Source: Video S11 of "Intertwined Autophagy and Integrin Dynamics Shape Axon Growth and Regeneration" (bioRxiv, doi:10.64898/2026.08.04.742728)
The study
The authors culture dorsal root ganglion explants from adult mice carrying a tandem RFP/EGFP-LC3B reporter of autophagic vesicles. They film vesicles in distal axons and growth cones, uninjured or after axons are cut with a needle, and label β1 integrin on live cells with an Alexa 647-conjugated antibody.

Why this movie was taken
It is one of four growth cone movies (S9-S12) covering LC3-RFP or β1-647 vesicles, before injury or 2 h after the cut. The text does not say which is which; from the figure order this is probably β1 integrin before injury, but that is unsure. Single panel, one fluorescence channel in grey, spinning disk confocal, 63× objective, 1 frame per s for 2 min; printed clock 0 to 119 s. The yellow outline appears to be the region analysed. Coloured lines are vesicle tracks from automated TrackMate analysis, one colour per vesicle; circles are probably its spot detections. The bar is unlabelled (10 µm in the matching figure).

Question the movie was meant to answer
How do labelled vesicles move within a growth cone, and how far does each travel over two minutes?

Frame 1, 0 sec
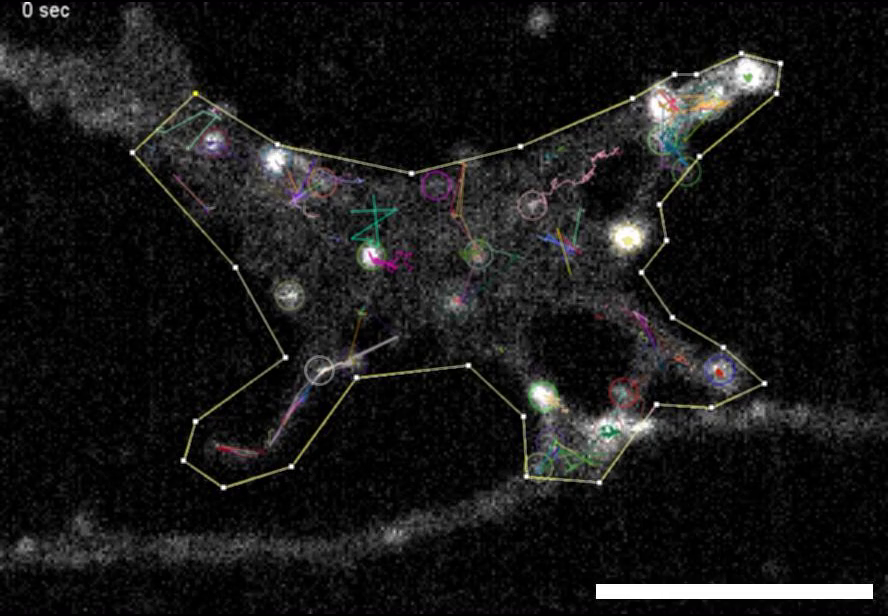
This is the growth cone of an adult mouse sensory axon, the motile ending that grips its substrate and steers growth. In neurons generally, β1 integrins link laminin outside the cell to actin inside. Endocytosis removes them from the surface, and endosomes recycle them or send them for degradation; motors carry these vesicles along microtubules, while actin dominates the thin periphery. Autophagosomes (LC3-positive) also often form in distal axons and return toward the cell body. The movie tests how far such carriers travel in two minutes. The label is probably antibody-bound β1 integrin, though LC3 cannot be excluded from this frame.

The growth cone is spread, with several arms reaching out from a broad centre; the thick process at one corner is probably its parent axon, and a thinner neurite passes beside it. Its brightest puncta lie mainly in the arms and near the margins, with fewer and fainter ones centrally. If this is β1, some could be surface adhesion clusters rather than endosomes. The faint haze could be surface receptor, unresolved small vesicles or, for LC3, cytosolic protein.

One frame cannot show motion, but the tracks already drawn, presumably for the whole recording, predict mostly confined jitter with a few longer excursions. Straight zigzags among dim spots may be linking errors.

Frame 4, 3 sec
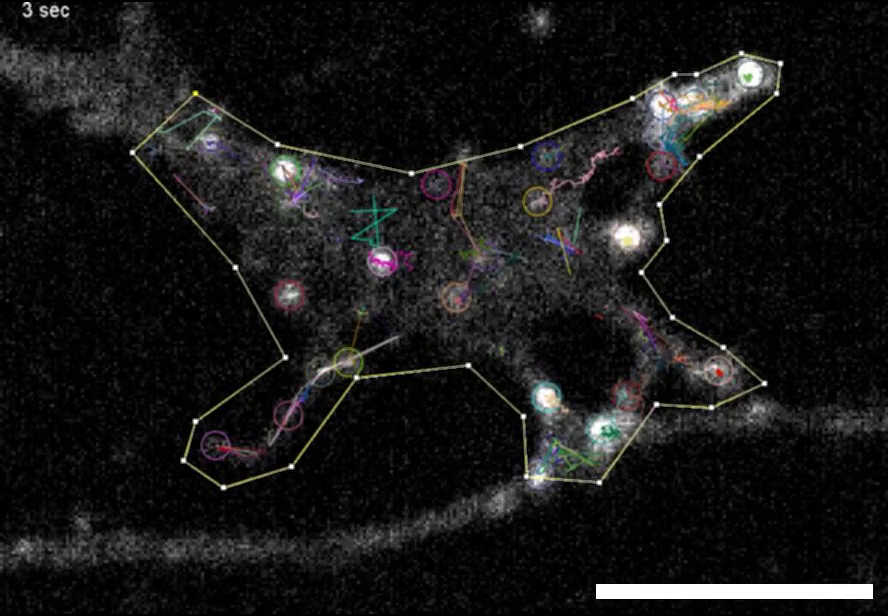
Most labelled structures hardly move over these three seconds, which fits vesicles held by actin or tethered to microtubules, or, if this is β1, surface adhesion clusters. The large puncta near the arm tip and beside the clear gap stay put. Two others creep about 0.4-0.5 µm away from the presumed parent axon: one near its entry moves gradually, and the central one mostly in the last second. A short motor run or passive drift could explain either.

One bright carrier behaves differently. It passes the stationary punctum in the arm touching the neurite, covering roughly 4 µm in two seconds (taking the bar as 10 µm). Such speed points to microtubule motors. By 3 s it has either paused at the arm's edge or continued into the neurite, where a new spot appears. Its path follows the neurite, which seems to cross this arm rather than just pass beside the growth cone as I said earlier, so this cargo may belong to the neurite.

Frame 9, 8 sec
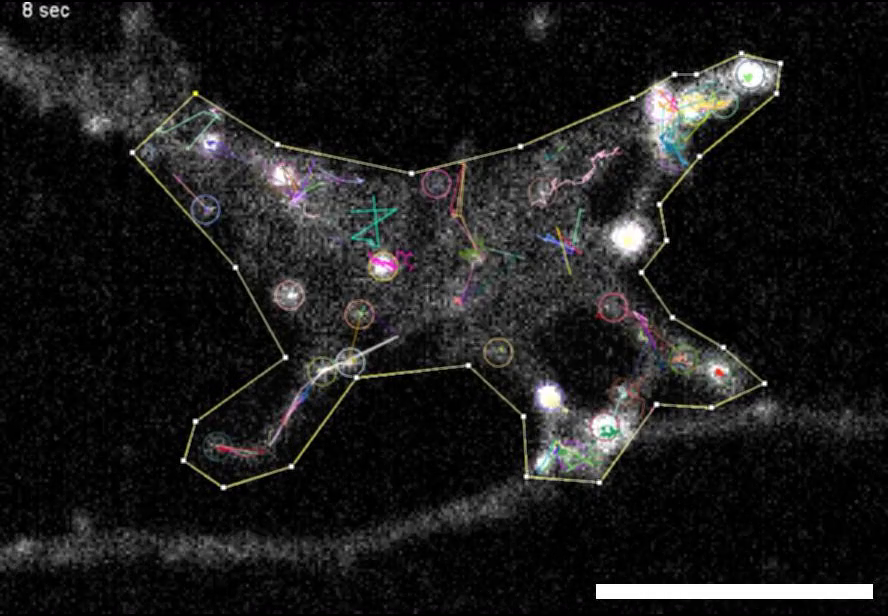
The central vesicle behaves like tethered cargo being tugged rather than cargo on a sustained trip. Its lunge away from the presumed parent axon reaches about 1 µm by 4-5 s (bar taken as 10 µm), recoils about halfway by 6 s and then holds, still some 0.5 µm out. This weakens my suggestion of general drift or a directed run. Opposing motors or a brief pull on an elastic actin tether could produce it. The punctum near the axon entry also lurches outward at 4-5 s, then dims and slips back by about 0.3 µm, so local membrane movement or a pull shared by both is possible too.

Where the neurite crosses, a bright carrier lingers at the arm's edge until 5 s, which favours a pause. It then stretches along the neurite and fades; the elongated spot slightly inside the arm at 8 s could be the same carrier reversing or a second one.

A new punctum appears in the presumed parent axon at 7 s, but its direction of travel is unclear. The large puncta at the arm tip and beside the clear gap remain anchored.

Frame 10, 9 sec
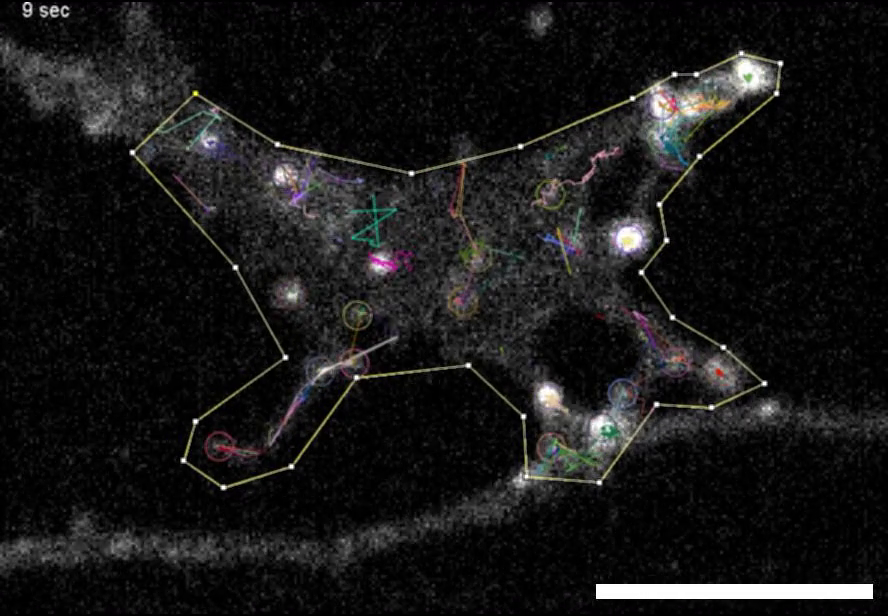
Cargo in the crossing neurite keeps moving while most vesicles in the growth cone stay held. The elongated carrier that lay just inside the arm at 8 s is gone from there, and a spot now sits about 0.8-1 µm further along the neurite, at the arm's edge. If this is one carrier, that speed fits a microtubule motor run, and its path again favours cargo of the neurite rather than of the growth cone. It could be the earlier carrier changing direction again, or a second one following the same route. On the neurite's other side a compact spot is now clearer, though its motion cannot yet be judged.

The central vesicle and the large puncta remain in place, consistent with tethering or, if this is β1, adhesion. The growth cone as a whole looked brighter at 8 s than just before, so the dimming of its puncta and haze within this second does not report lost label. Several faint detections in the centre switch on or off at the same time, so some may be noise, supporting my caution about the zigzag tracks.

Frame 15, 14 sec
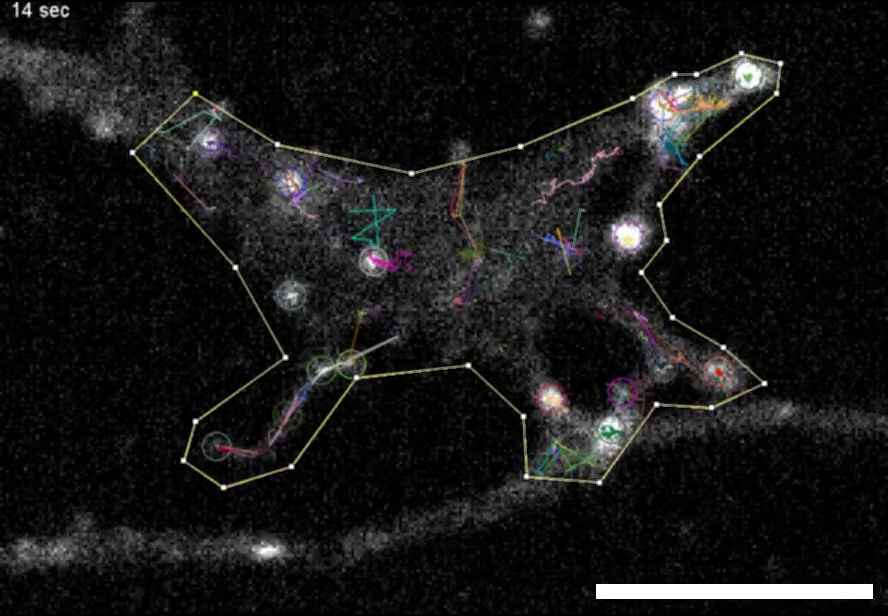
The carrier in the crossing neurite has committed to a long run, the clearest directed transport so far. It leaves the arm's edge and travels steadily away from the growth cone without reversing, covering about 10 µm in five seconds if the bar is 10 µm. It starts at about 1 µm/s and then runs at roughly 2-2.5 µm/s, which fits fast motor transport on microtubules after a pause or a tug-of-war at the crossing. Autophagic vesicles are usually slower (about 0.5 µm/s on average in young rat optic nerve, PMC13378960), so this speed leans towards an endosome carrying β1, without proving it. The neurite's polarity is unknown, so kinesin and dynein are both possible. The run follows the neurite beyond the analysed outline, which strengthens the view that this cargo is not the growth cone's own.

On the neurite's other side, the compact spot starts to creep the opposite way, gaining about 0.7 µm, mostly between 9 and 10 s. Within the growth cone, the vesicle near the axon entry drifts about 0.5 µm further from the presumed parent axon, while the central vesicle relaxes about 0.3 µm towards it, close to where it started. The large puncta stay anchored, consistent with tethering or adhesion.

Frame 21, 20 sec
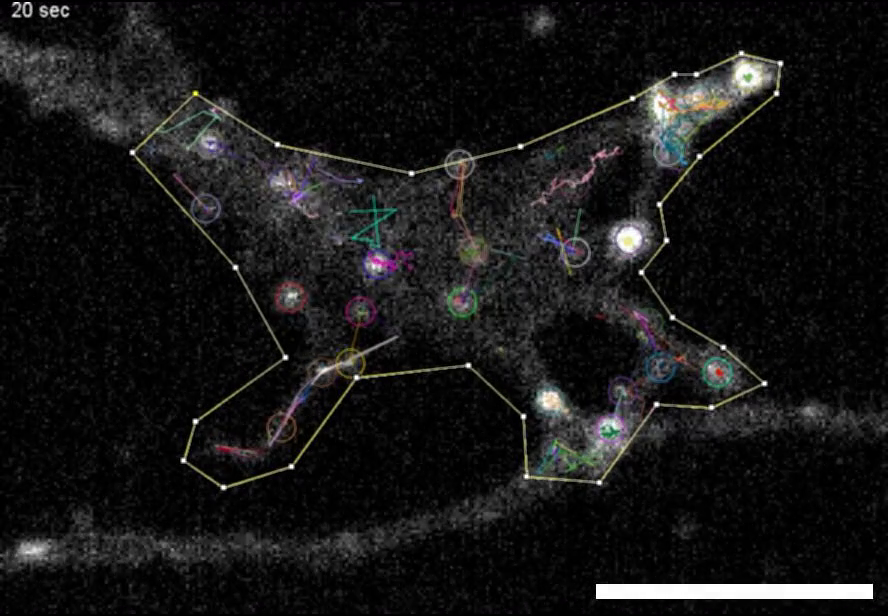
The long-distance carrier in the crossing neurite keeps going but changes pace. It covers about 2.5 µm in the first second, then drops by 17 s to a fairly even 1 µm/s or so, without reversing (taking the bar as 10 µm). Fewer pulling motors, opposing motors or extra drag could explain the slowing. Its speed now overlaps that of autophagosomes in other neurons, so only the earlier fast phase leans towards a β1 endosome.

On the neurite's other side, the compact spot creeps about 1 µm further the opposite way, mainly between 17 and 19 s. If both lie in one neurite, traffic there is bidirectional.

In the growth cone, the vesicle near the axon entry stops creeping outward at about 18 s and turns back by a few tenths of a micrometre, dimming as it does. A punctum at the concave margin near the centre shifts inward by about 0.5 µm, a pace compatible with actin retrograde flow (about 0.08 µm/s in sensory growth cones, PMC4713067), though membrane movement could also explain it. A faint central spot persists after 16 s, so it is probably real, perhaps brought into focus. The large puncta stay anchored.

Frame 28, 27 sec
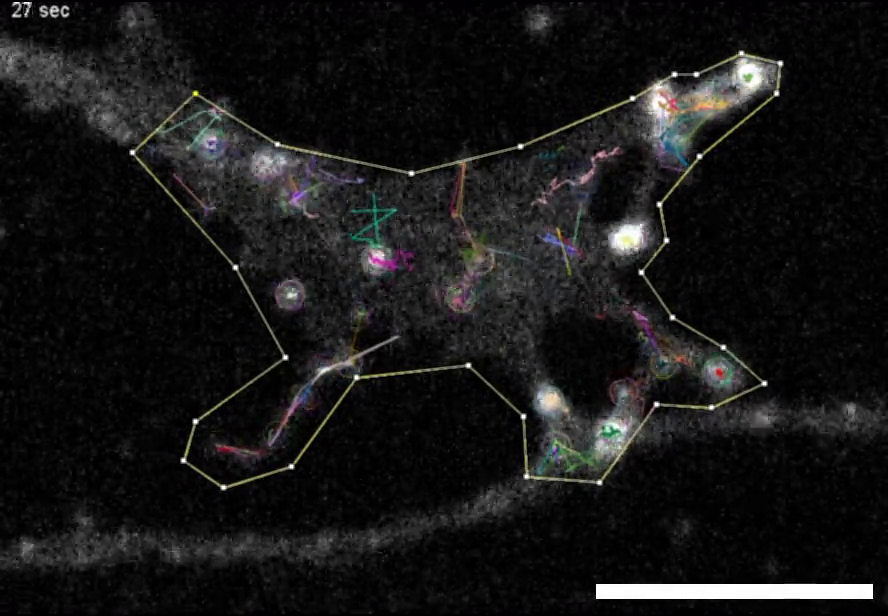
A labelled structure near the axon entry now slips back toward the presumed parent axon, in short steps rather than a sustained run. If the bar is 10 µm, it moves about 0.5 µm between 20 and 21 s, then creeps about as far again, brightening briefly and broadening by 27 s. It could be an endosome drawn along by dynein or by retrograde actin flow, or membrane movement carrying a surface integrin cluster. The broadening could mean a second vesicle close by or a change in focus. The central vesicle, its neighbour and the large puncta hold their positions, which keeps tethering or adhesion likely.

In the crossing neurite, the long-distance carrier leaves the field soon after 20 s. The spot on the opposite side gains a further 1.5 µm or so away from the growth cone, mostly between 21 and 25 s, and then pauses. This stop-and-go movement fits intermittent motor engagement and strengthens the view that traffic there is bidirectional, if both belong to one neurite.

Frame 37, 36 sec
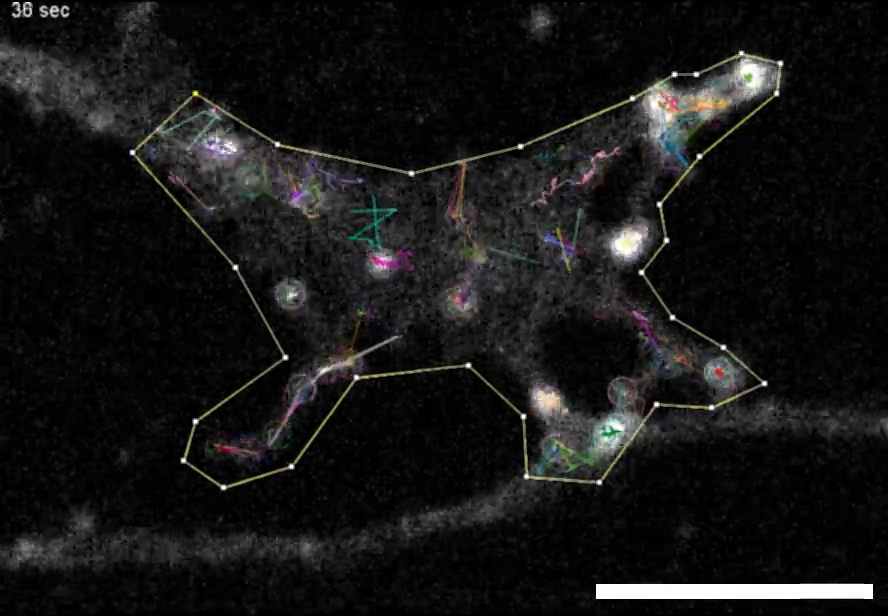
The structure near the axon entry now commits to a retrograde run, probably as a vesicle pulled by dynein along microtubules. It creeps toward the presumed parent axon until about 30 s, sharpening into a compact spot, then speeds up to roughly 0.5 µm/s by 32-33 s if the bar is 10 µm. Actin retrograde flow in sensory growth cones is much slower (about 0.08 µm/s, PMC4713067), so this phase weakens flow as the main driver and makes a substrate-held integrin cluster less likely. The speed suits either an endosome or an autophagosome, so it does not identify the label.

As it approaches, the resident punctum just inside the axon entry shifts about 0.3-0.4 µm toward it, mostly between 27 and 30 s, perhaps on the same tracks or by chance. By 34 s the two signals meet, and one brighter, elongated signal remains there at 36 s. They may have docked, fused or simply overlapped.

In the crossing neurite, the outward-moving spot resumes after its pause and leaves the field soon after 32 s. Vesicles in the central growth cone and its other arms remain largely held, so transport is selective.

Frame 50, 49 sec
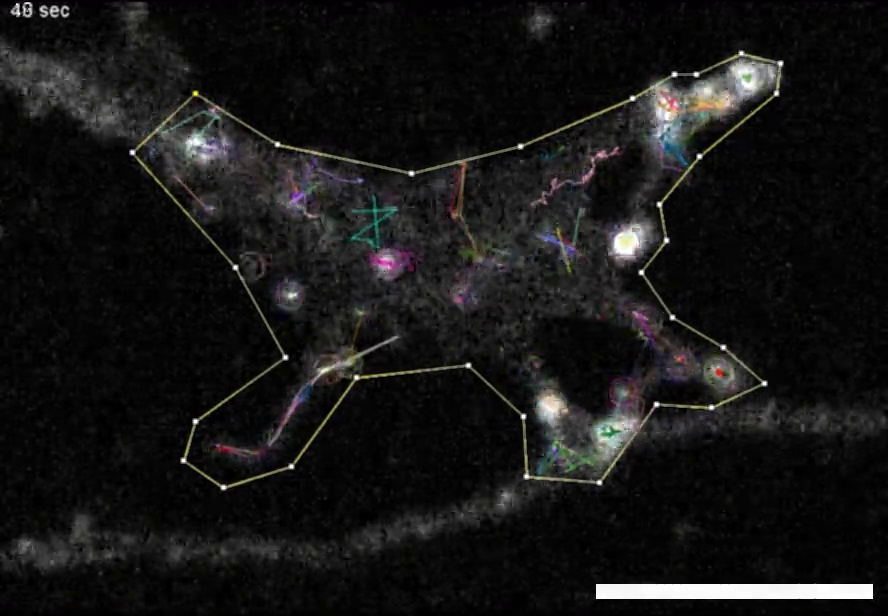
Cargo now runs in the opposite direction along the stretch of the crossing neurite used earlier by the long-distance carrier. A compact vesicle heads toward the growth cone, speeding up to just over 1 µm/s between 38 and 42 s and covering about 7 µm in all (taking the bar as 10 µm). It then slows and stalls short of the arm, dimming only at the very end. On the arm's other side, a fainter, smeared signal also travels toward the crossing between 43 and 47 s, about 5 µm at just over 1 µm/s if it is one carrier, while another spot passes briefly near the edge of the field. Traffic thus converges on the crossing from both sides, a stronger case for bidirectional transport than comparing the two sides at different times. An earlier carrier also paused near this crossing, so it may hinder transport, although detached motors or local tethering could equally stop cargo there.

The combined signal near the axon entry ends its fast phase, shifting only about 0.5 µm farther toward the presumed parent axon. Docking or opposing motors could hold it. The central vesicle stays held. Its neighbour fades after about 45 s without clear travel, perhaps by leaving focus; if it is a β1 cluster, dispersal is also possible.

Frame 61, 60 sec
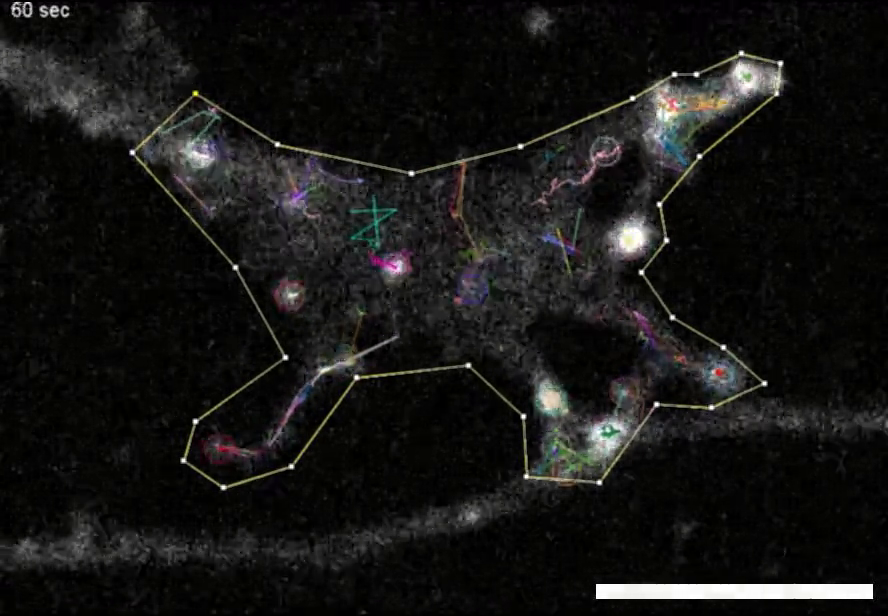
The stalled vesicle in the crossing neurite recovers and inches toward the growth cone arm. It stands out again by 51 s, then creeps about 1 µm to the arm's edge by 56-58 s (bar taken as 10 µm), far slower than its earlier run. The dimming at 49 s was therefore not loss of the cargo; it probably shifted focus. Slow creep suits weak or opposed motor pulling, or passage through a crowded crossing, which supports hindrance at this site.

A second vesicle follows it. From about 52 s a fainter spot trails roughly 3 µm behind, both visible at once; it creeps forward, then jumps about 1 µm between 57 and 58 s and sharpens, ending about 2 µm behind the arm's edge as the first signal there weakens. Successive carriers slowing on the same approach fit a local obstacle better than a fault in one vesicle's motors.

In the growth cone, the central vesicle moves about 0.4 µm away from the presumed parent axon, mostly in the last few seconds, again like tethered cargo. The merged signal at the axon entry stays put, so its retrograde run has paused, and the large puncta remain anchored.

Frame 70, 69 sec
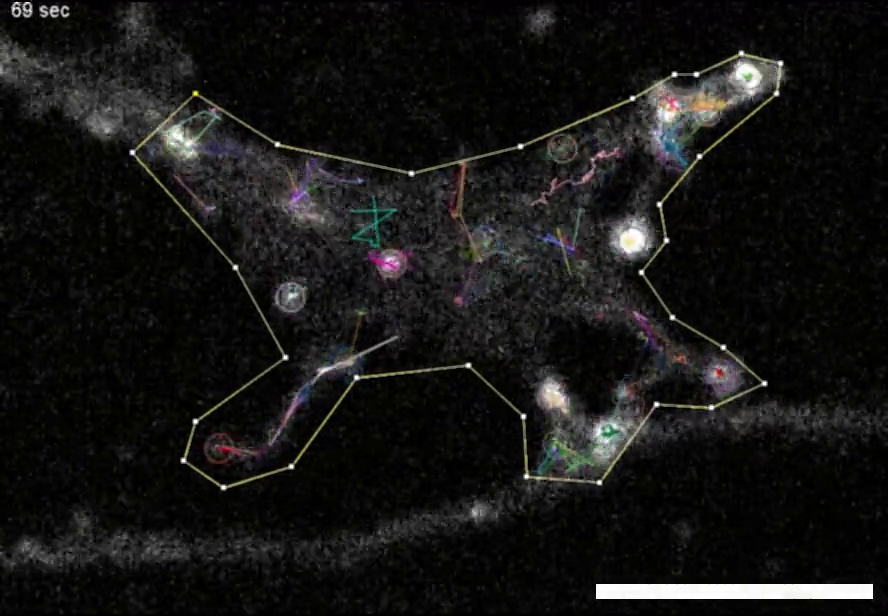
The merged signal at the axon entry resumes its retrograde movement, which makes its halt up to 60 s look like a pause rather than permanent docking. It creeps about 0.8 µm toward the presumed parent axon over nine seconds (bar taken as 10 µm), much slower than its earlier run. A brake on dynein, such as opposing kinesin or a tether, would fit, but at this pace actin flow or membrane movement is possible again. By 68-69 s it looks elongated, so two vesicles may still be sitting side by side rather than fused. A faint spot also shows farther along the axon, about where one already stood in the first half-minute, so it probably did not come from this signal and may be a held vesicle there.

In the crossing neurite, the compact spot edges nearly 1 µm toward the arm by about 66 s, then slips most of the way back. This reversal suggests opposing motors or an elastic tether.

The central vesicle only jitters, and the large puncta remain anchored.

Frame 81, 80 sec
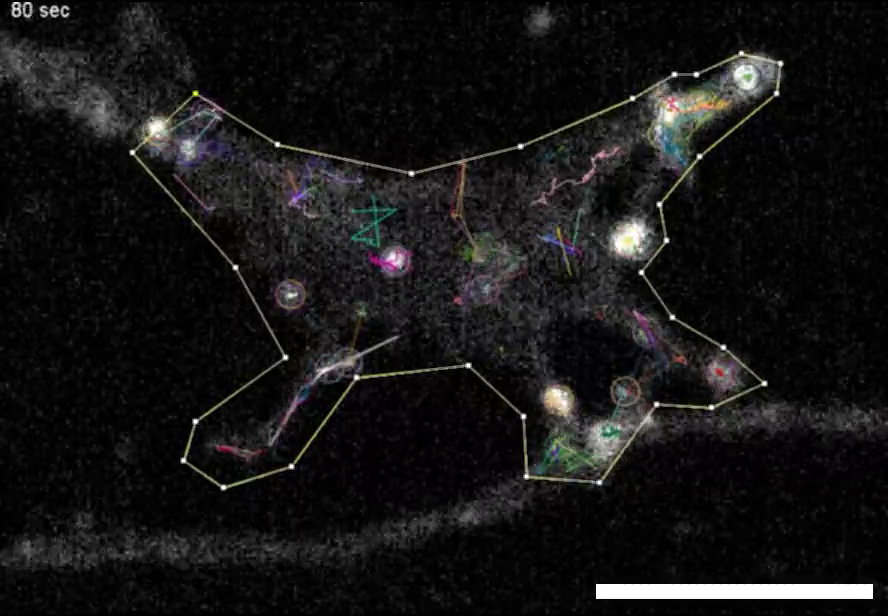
The two cargoes at the axon entry come apart, which strongly favours side-by-side contact or overlap over fusion. One spot advances about 1 µm toward the presumed parent axon, mostly between 69 and 73 s, while the other stays behind or slips slightly back into the growth cone (bar taken as 10 µm). By 80 s they sit about 1.4 µm apart, with the leading spot compact and brighter, probably from better focus. At roughly 0.25 µm/s, this fits a short dynein-driven step out of the shared stopping place; both then mostly hold position. Splitting of one fused compartment remains possible. The faint spot farther along the axon was already present, so it did not come from this separation.

In the crossing neurite, the compact spot slips back about 0.5 µm, hovers and dims by 80 s, without a sustained run. The central vesicle edges only about 0.2 µm, still like tethered cargo, and the large puncta remain anchored.

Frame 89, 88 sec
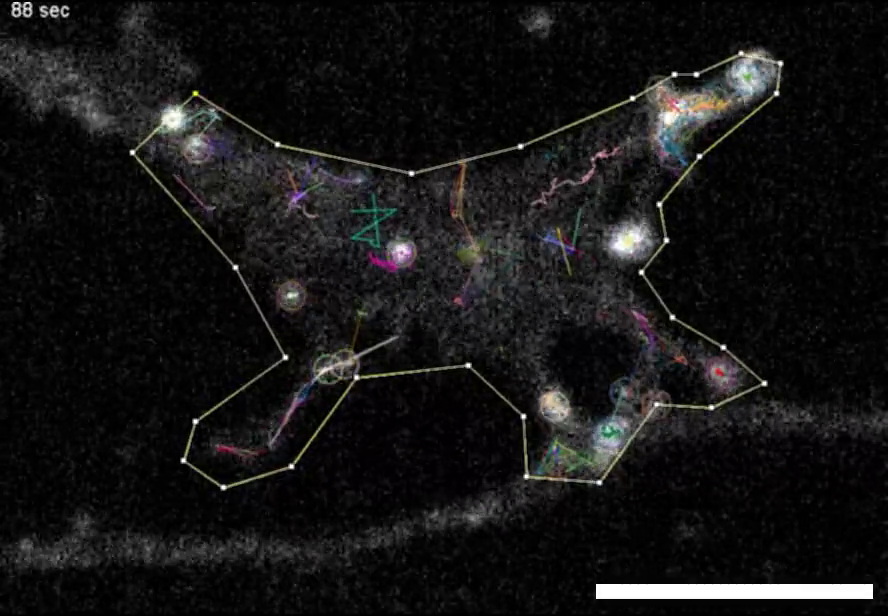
The leading cargo at the axon entry stops its retrograde advance and sidesteps across the width of the presumed parent axon, ending slightly back toward the growth cone. It shifts about 0.6 µm, mostly between 81 and 85 s (bar taken as 10 µm), then holds. A vesicle changing microtubules, pulled by motors bound to more than one track or swinging on a tether could all move this way; so could local membrane movement. Its advance at 69-73 s was therefore a brief step rather than the start of a sustained run into the axon. The trailing spot slips back by only about 0.2 µm, and the two remain about 1.4 µm apart as separate spots, which still argues against stable fusion.

The central vesicle edges about 0.3 µm away from the presumed parent axon, within its usual tethered range. The large puncta stay anchored, and the crossing neurite shows no clear new run.

